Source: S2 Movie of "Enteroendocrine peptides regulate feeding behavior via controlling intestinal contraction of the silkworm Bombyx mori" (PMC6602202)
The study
The authors isolate peptides from the midgut of silkworm larvae, look for where they and their receptors are expressed, and test what they do to feeding and to movements of the gut.

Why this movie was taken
It is part of the tests on spontaneous gut movement in opened larvae. The caption says it shows the ileum, a part of the hindgut; the matching figure uses 2-day-old fifth-instar larvae (hybrid strain Kinshu × Showa) fed ad libitum. The opened abdomen lies in B. mori Ringer's solution and is filmed with a USB digital microscope; there is no fluorescent marker, and colours are those of the tissue. In the recording, Ringer's solution (control) is added at 60 s and allatotropin, a peptide, at 10−6 M at 120 s. There is a single view inside a black surround, with no labels, clock or scale bar. Frame interval, and whether the file is cut or runs in real time, are not stated.

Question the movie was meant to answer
Do the spontaneous movements of the ileum change after Ringer's solution or allatotropin is added, and if so, how?

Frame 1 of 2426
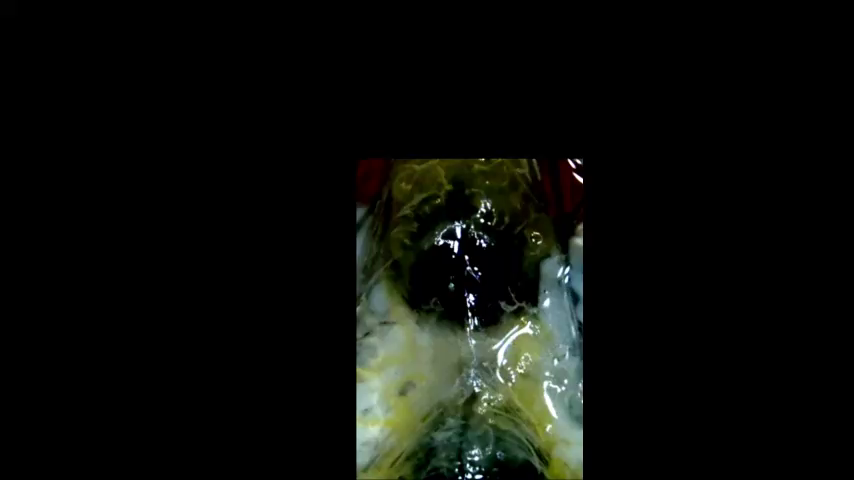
The hindgut of this larva takes leaf residue from the midgut and passes it toward the rectum. In another moth larva, Manduca, faecal pellets begin to form in the ileum and are pressed through the colon by its muscle [PMC10291339]. The dark, leaf-filled sac is probably the end of the midgut. The pale funnel tapering from it to a narrow waist is probably the ileum, and the second dark chamber, with fibrous bands fanning over it, is probably the colon. The branching threads on the dark sac look like tracheae, which bring oxygen to the gut wall. The yellow and white tissue alongside is likely Malpighian tubules and fat body.

In insects generally, visceral muscle of the hindgut contracts spontaneously, and nerves and peptides adjust its rate and strength. Allatotropin, named for stimulating juvenile hormone synthesis, also stimulates visceral muscle in several insects through a G protein-coupled receptor [PMC4357254], though in a kissing bug it had no effect on the unstimulated gut [PMC4405368]. Adding Ringer's first tests whether fluid or handling alone alters the rhythm before the peptide is given.

At this point the gut should be in its untreated baseline. Both dark compartments look full, as expected in a feeding larva, so the wall is probably under some stretch, which can itself promote contraction. One frame cannot show whether the waist is a contracted ring or simply the resting shape; repeated narrowing and relaxation would settle that.

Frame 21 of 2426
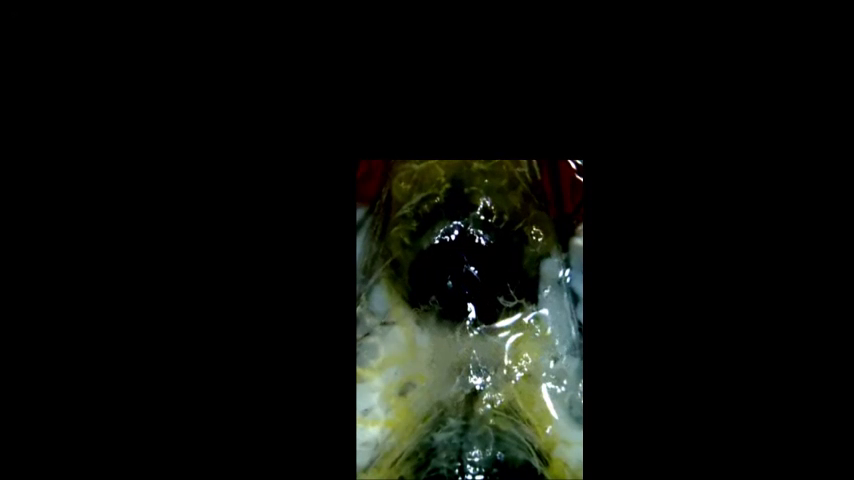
The ileum is caught near the peak of a contraction and then relaxes, still in the untreated baseline. For about the first 10 frames the dark sac's pale spot and its tracheae on both sides stay close to the waist or creep slightly nearer. They then move back from it by about 3% of the sac's width, and are still moving at the end. The chamber beyond the waist shifts slightly the other way, away from the sac, while the fat body alongside stays still, so the preparation as a whole is not sliding. The funnel between sac and waist is therefore lengthening as its visceral muscle loses tension.

The surface follows the same course. The crease running along the funnel from the sac toward the waist loses its continuous line, and the folds beside the waist flatten as the wall comes off its shortened state. Flow of the Ringer's film could change this shine, but it would not by itself carry tracheae on both flanks in one direction.

No dark residue visibly passes the waist, so the contraction now ending looks local. A renewed shortening after a rest would show that it belongs to a rhythm.

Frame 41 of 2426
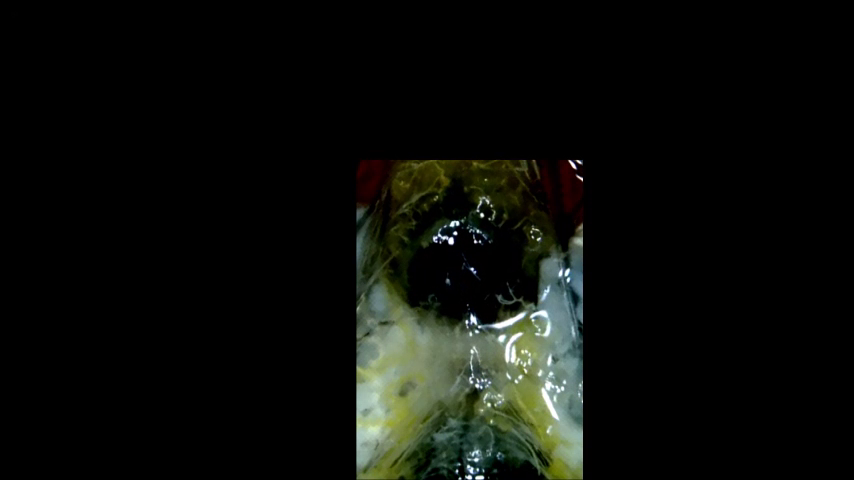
The ileum finishes relaxing and comes to rest, still in the untreated baseline. The dark sac's pale spot and tracheae drift the last part of the way back from the waist, quickly at first and then more slowly, and hardly move over the final frames. The chamber beyond the waist has also settled. Relaxation from near peak to near rest has thus taken about 30 frames, and its slow tail fits visceral muscle losing tension against the elastic recoil of a full sac.

The surface settles with it. A smooth contour joins across the junction of sac and funnel, and the yellowish bulge flanking the funnel takes on a rounder outline, so this pattern probably marks the relaxed wall. Draining or spreading of the Ringer's film may add to the changing shine.

This is the end of one contraction, so a rhythm is not yet shown. The waist does not visibly open as the funnel lengthens, and no dark residue enters it.

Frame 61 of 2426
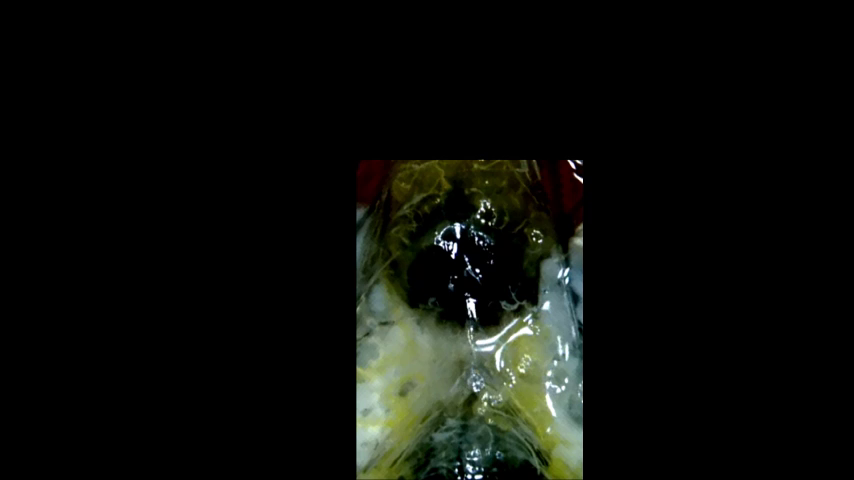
The ileum contracts again after its rest, about as strongly as the contraction that was ending when the file began, and still in the untreated baseline. The wall is still at first. From about frame 48 the tracheae beside the yellowish bulge move toward the waist first, followed by the dark sac's pale spot and then the tracheae on the opposite side, so the contraction probably starts on the yellowish flank. By the end the sac has moved by about 4% of its width and has not begun to recover. The chamber beyond the waist shifts very slightly toward the sac at the same time. The funnel between them is therefore shortening and drawing in both ends, as longitudinal visceral muscle would cause.

The midline crease becomes a nearly continuous line, and near the peak the upper margin of the dark throat at the waist moves toward the colon, as if the end of the funnel is being squeezed by circular muscle.

A repeat after rest supports spontaneous contraction, and fluid drainage alone should not move the tracheae. A push from the full sac could add to the shift. No residue visibly crosses the waist, so propulsion is not shown.

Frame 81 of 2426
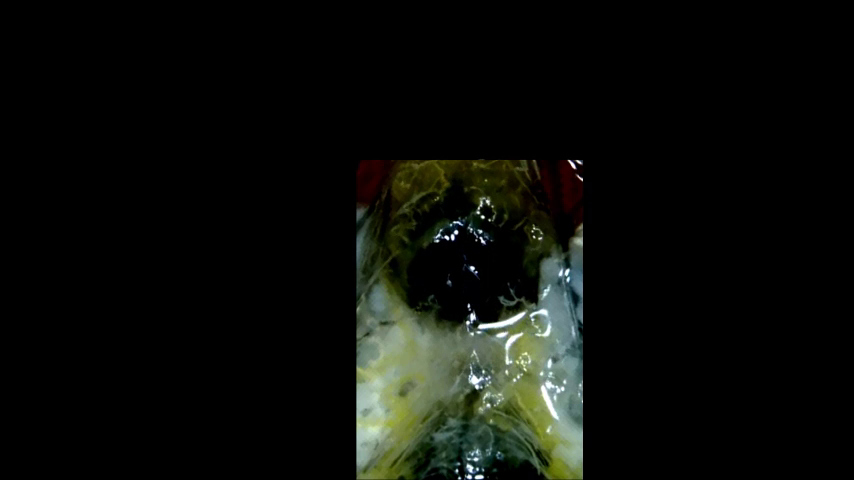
The ileum now probably relaxes from its second movement, still in the untreated baseline if the file runs evenly. After a short hold, the midline crease breaks up and the folds beside the yellowish bulge slide back toward the dark sac. Only late in the interval do the sac's lower edge and its tracheae shift slightly away from the waist, reversing their earlier displacement. The funnel is therefore probably lengthening as longitudinal muscle loses tension, while its surface just above the waist broadens, as if circular muscle also eases or fluid fills the lumen.

This return of the tracheae strengthens the case for a reversible muscle cycle: shortening, brief hold, then recovery. Active pulling by the sac wall remains possible, since the sac's surface also changes curvature. The waist and the chamber beyond barely move, and no dark residue enters the funnel, so the movement still looks local, without visible propulsion.

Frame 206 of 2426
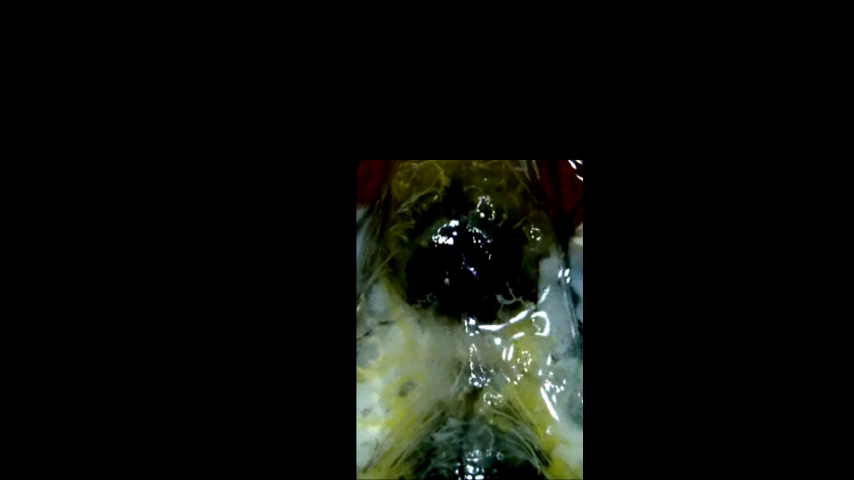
The ileum beats about every 55 frames in this stretch, and its second beat is weaker and one-sided, probably still in the untreated baseline. In the first beat, near frame 126, the tracheae beside the yellowish flank, the dark sac's pale spot and the tracheae on the opposite side all move toward the waist and return. The chamber beyond the waist is drawn slightly toward the sac. The midline crease runs from sac to funnel, and the upper margin of the dark throat at the waist is briefly pushed toward the colon, so this beat probably combines lengthwise shortening with a squeeze at the funnel's end.

In the second beat, near frame 178, the tracheae of the yellowish flank move almost as far as before. The pale spot moves less than half as far, and the opposite tracheae do not join in. Contraction therefore probably started on the yellowish flank but failed to spread across the gut. That pattern suits muscle bundles that can be excited separately better than a shift of the whole preparation or of the fluid film.

Between beats the wall settles slowly to rest. No residue visibly crosses the waist, so neither beat looks propulsive.

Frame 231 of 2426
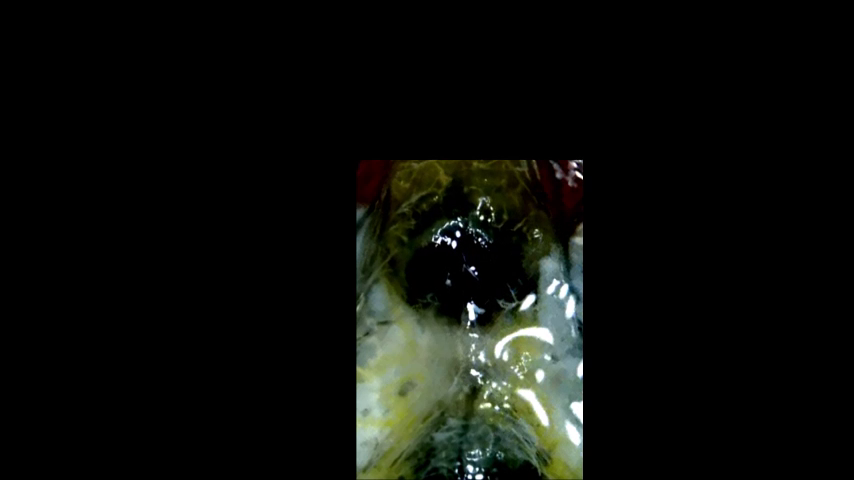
The bathing fluid, rather than the gut muscle, drives most of this interval, while the ileum rests. Over the yellowish flank and the adjoining fat body the wet surface is abruptly disturbed, stays veiled and almost still, then clears into broad, smooth reflections. This fits liquid arriving, probably the Ringer's control. A companion recording from the same study, with additions stated as 60 s apart, shows its two fluid pulses about 1,825 frames apart, close to 30 frames per second. At that rate this pulse comes about 7 s into the file, so the start of the recording has probably been cut.

The dark sac's pale spot and the tracheae on the side away from the fluid hold their resting places until the last few frames, when they begin to move toward the waist. The arrival therefore does not itself trigger an immediate contraction, and the next beat is only now starting, somewhat later than the preceding spacing of about 55 frames would give. The tracheae under the fluid change outline while veiled and then return, which fits refraction better than a pull from the wall. No residue visibly crosses the waist.

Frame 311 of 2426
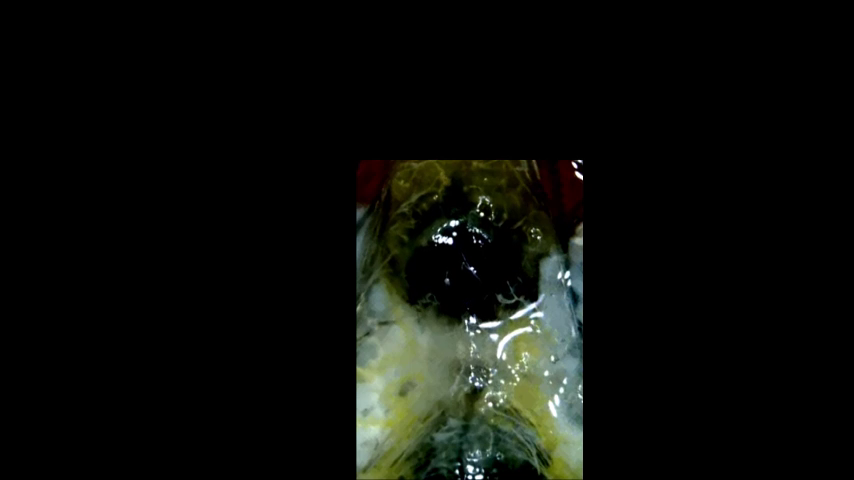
The ileum keeps beating right after the fluid arrives, with a full beat and then a weak one before it settles. In the first, near frame 246, the dark sac's pale spot moves toward the waist as far as in the strongest earlier beats. The tracheae on both flanks follow, the chamber beyond the waist is drawn slightly toward the sac, and the throat at the waist is briefly encroached on from the funnel side. The tracheae opposite the yellowish flank reach their furthest point last and hold there for several frames before letting go.

In the second beat, near frame 286, the tracheae of the yellowish flank move again, but the pale spot travels little from its partly relaxed position and the opposite tracheae go on relaxing. Contraction on the yellowish flank therefore again probably failed to spread, as in the weak beat seen before the fluid arrived. Because that pattern was already present, the fluid need not have caused it.

If the fluid was Ringer's, the control addition neither stopped nor clearly weakened the movement within the first 2–3 s. The broad reflections over the fat body shrink early, so the liquid film has probably thinned or spread. No residue visibly passes.

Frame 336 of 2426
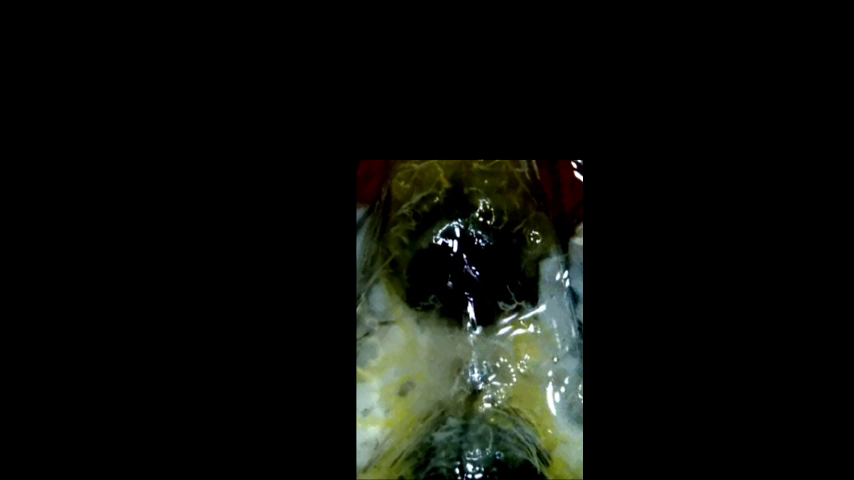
The ileum rests for most of this interval, then begins a strong contraction that has not reversed by its end. The tracheae beside the yellowish flank move toward the waist first and furthest. The dark sac's pale spot has covered only part of that distance by the last frame, and the opposite tracheae have barely started, so contraction again appears to begin on the yellowish flank and spread across. The colon shifts slightly toward the sac as the sac moves toward the waist. The funnel between them is therefore shortening and pulling on both, which fits longitudinal muscle of the ileum better than a push from the full sac.

The midline crease lengthens from the funnel well up onto the sac, and the smooth contour over the yellowish flank breaks into short folds as the wall changes shape. The sac's upper surface also changes curvature, so its own muscle may contract as well, or its wall may simply be stretched by the pull.

An abrupt onset after quiet fits spontaneous, intermittent activity that continues after the fluid disturbance. Dark contents advance only with the sac's edge; none visibly crosses the waist.

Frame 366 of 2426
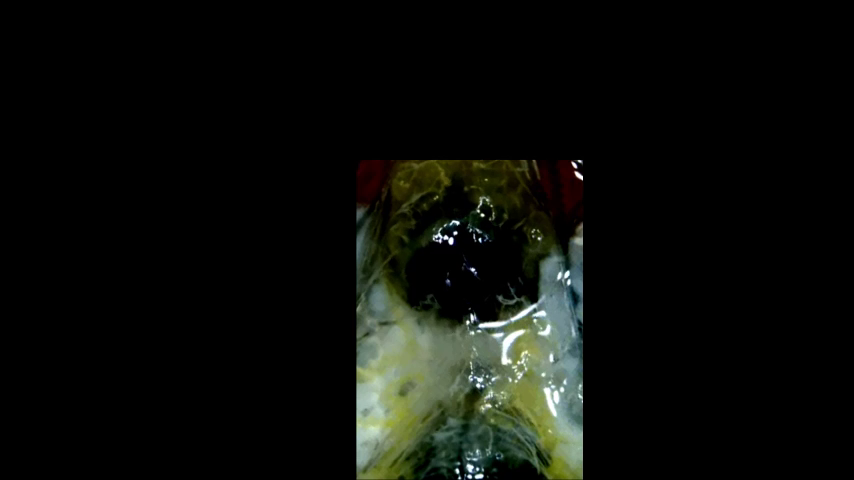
The ileum completes its strong beat: it shortens further for about 15 frames, then relaxes within about the next 15. The dark sac's pale spot and the tracheae on both flanks reach their closest approach to the waist around frame 346–351, now including the side that had barely started. The colon reaches its closest approach to the sac at the same time, and near the peak the upper margin of the dark throat at the waist is pushed toward the colon. The beat has therefore spread across the whole funnel, with lengthwise shortening and probably a brief squeeze at its end.

Relaxation is about as quick as the shortening was. Most of the sac's displacement is lost by the end of the interval, while the colon returns more slowly. The crease retreats toward the sac–funnel junction, and the short folds over the yellowish flank rejoin into one smooth contour as the wall lengthens.

The sac's upper surface also recovers its curvature, as expected once the ileum stops pulling. This reversible cycle, with both ends moving in opposite directions, favours muscle over drift of the preparation. No residue visibly crosses, so even this strong beat shows no propulsion.

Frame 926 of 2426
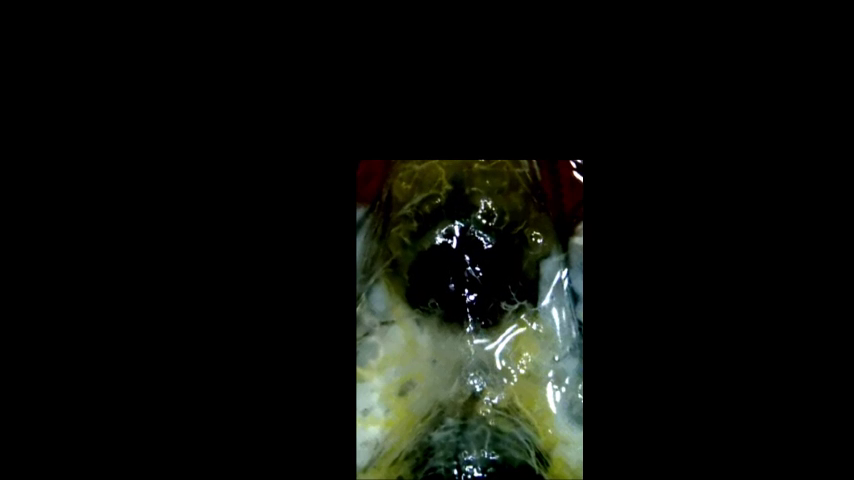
The ileum changes its pattern of beating in this stretch, from alternating strong and weak beats to evenly strong, slower ones. At first the yellowish flank contracts about every 53 frames, roughly 1.8 s at 30 frames per second. Only every second beat spreads: the tracheae on the opposite flank move fully near frames 456, 556, 661 and 766 and hardly move in the beats between. From about frame 766 onward each beat is full on both sides and the interval lengthens to about 80 frames, or 2.7 s. Full beats thus become more frequent, from about every 105 to every 80 frames, although the flank itself fires less often.

One explanation is that a pacemaker on the yellowish flank was firing faster than the opposite muscle could recover, and that slowing let every beat be conducted. Fading stretch, temperature or time in the bath could cause the slowing. No new fluid arrives near the change.

As the last beat starts, the tracheae of the yellowish flank again move before the pale spot and the opposite tracheae. Full beats also draw the colon slightly toward the sac. At rest the sac lies no nearer the waist than before, so the muscle shows no lasting shortening. No residue crosses the waist.

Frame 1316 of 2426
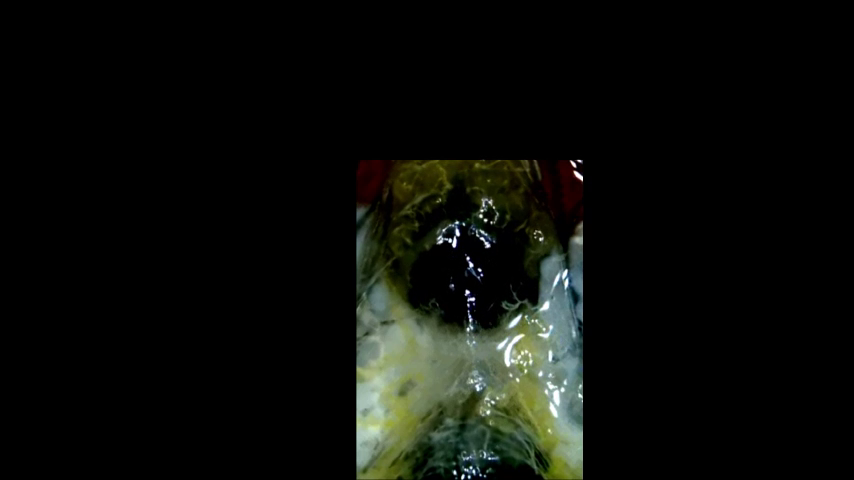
The ileum holds a steady rhythm throughout this stretch. Five more full beats follow one another 75–80 frames apart, about 2.6 s at 30 frames per second, and each carries the dark sac's pale spot almost the same distance toward the waist, about 5% of the sac's width. No beat is dropped or confined to one flank. Stable interval and reach suggest that neither pacing nor contractile strength is changing.

Each beat runs in the same order. The tracheae of the yellowish flank move first, within the same few frames as the surface of the funnel changes. The pale spot follows, and the tracheae on the opposite flank lag by roughly a quarter of a second. The sac moves most at its edge next to the funnel and less farther up, and the colon is drawn slightly toward the sac, so the ileum is probably pulling on both rather than being pushed. Near each peak the throat at the waist is briefly encroached on from the funnel side, as by a circular squeeze.

The throat returns after every beat, with no visible passage of residue. No new fluid arrives, so this is probably still the Ringer's control, where an unchanged rhythm is expected.

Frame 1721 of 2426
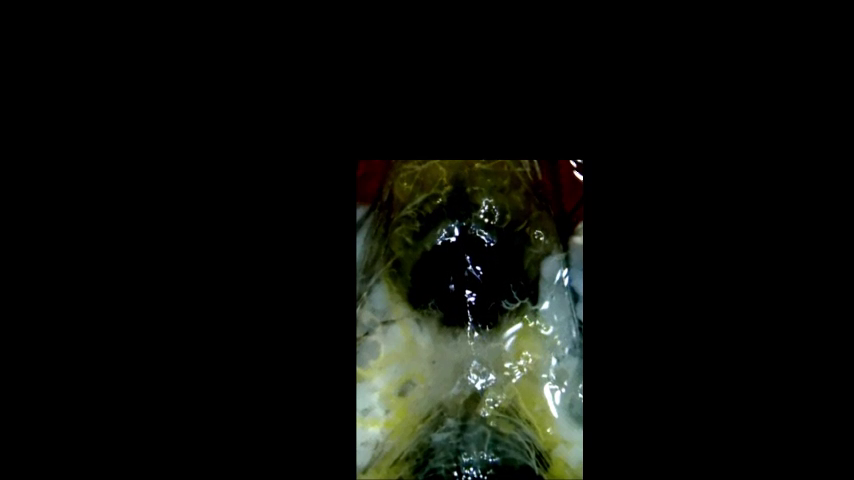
The ileum keeps its beat-and-rest rhythm, with one weaker beat among full ones. Beats come 75–90 frames apart, and the latest cycle takes about 85. One beat, near frame 1471, reaches only about 60% of the usual stroke; the next is full again, so strength varies from beat to beat without a trend.

In the latest cycle most of the tracheal return happens quickly. The muscle then rests for over a third of the cycle and contracts progressively: the crease first extends as a split line at the dark sac's edge, then becomes a longer chain up the sac as the tracheae near their full shift. At the peak the sac reaches about as near the waist as before. During the long rest before this beat the colon settles slightly farther from the sac than usual and is then drawn back as the funnel shortens, which suggests full relaxation rather than rising tone.

No fluid reaches the preparation in this stretch, so these beats should still belong to the Ringer's control and cannot report on allatotropin. The sac stays full, with no visible passage of residue.

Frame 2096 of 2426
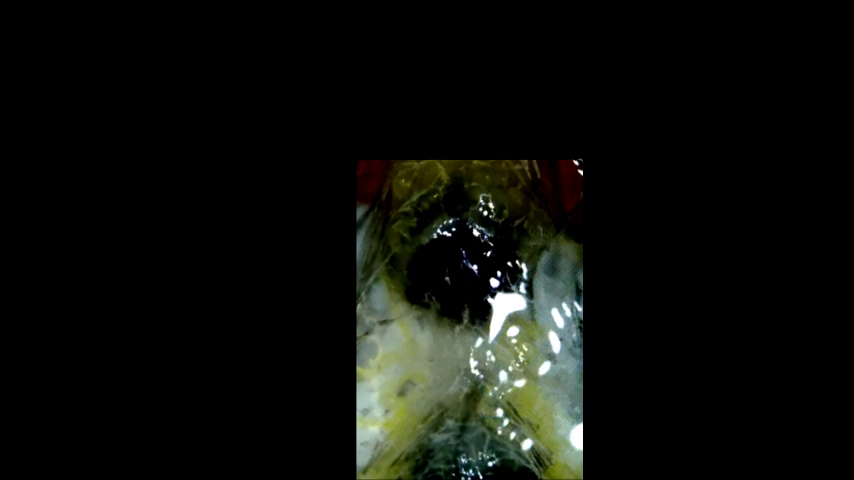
The ileum completes four more ordinary full beats, 75–90 frames apart, and then liquid floods its yellowish flank as the muscle returns to rest. In the last beat, near frame 2051, the dark sac's tracheae move toward the waist as the crease lengthens, hold there, then return. Strength and spacing are those of the preceding control beats, so the rhythm is intact when the fluid arrives.

Fluid first appears about frame 2076 and spreads from the pale tissue beside the gut across the funnel and onto the sac. The tracheae on that side look displaced and spread out, but those on the opposite side and the sac's pale spot stay at their resting positions, so refraction or fluid lifting the tissue fits better than contraction. The crease vanishes once flooded, so it is probably largely a surface reflection that follows the wall's shape.

This is probably the second addition, allatotropin. If the fluid at frame 211 was Ringer's, 60 s between the two gives about 31 frames per second, which fits a cut at the start of the file. The steady beats between them would then be control activity, and no peptide response is readable yet.

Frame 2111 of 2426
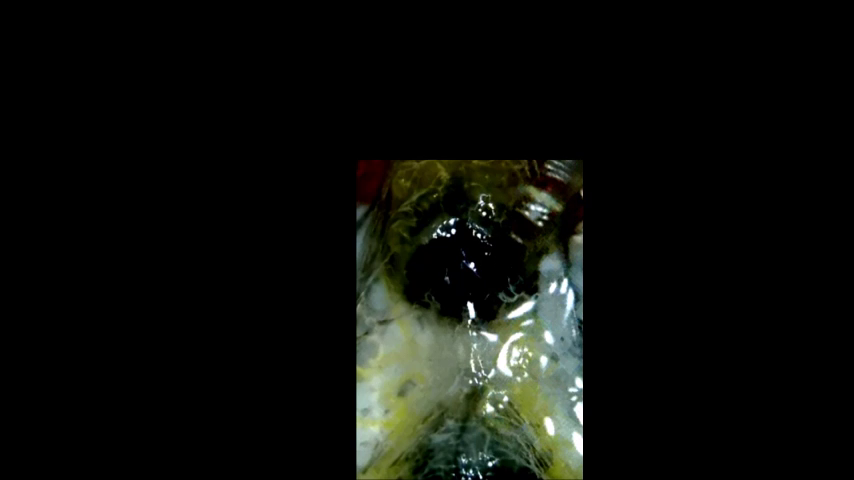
The fluid pulse crosses the ileum and then thins, while the visceral muscle shows no clear contraction of its own. Liquid first pools over the flank of the dark sac and the funnel, then clears to expose the tracheae at the sac's lower edge, now compact and curled instead of splayed. The opposite tracheae, the sac's pale spot, the waist and the colon keep their places throughout. This one-sided change and partial return support refraction or lifting by fluid over a pull from the ileum. The pale tissue beside the gut ends with a new blunt outline, so the liquid has probably shifted loose tissue too.

The crease reappears as the flood recedes, as expected if it is a reflection following the wall. The picture hardly changes and then jumps, possibly a recording hold, so its speed says nothing about muscle.

If this is allatotropin, the peptide has probably only begun reaching its receptors; the next beats must show any response.

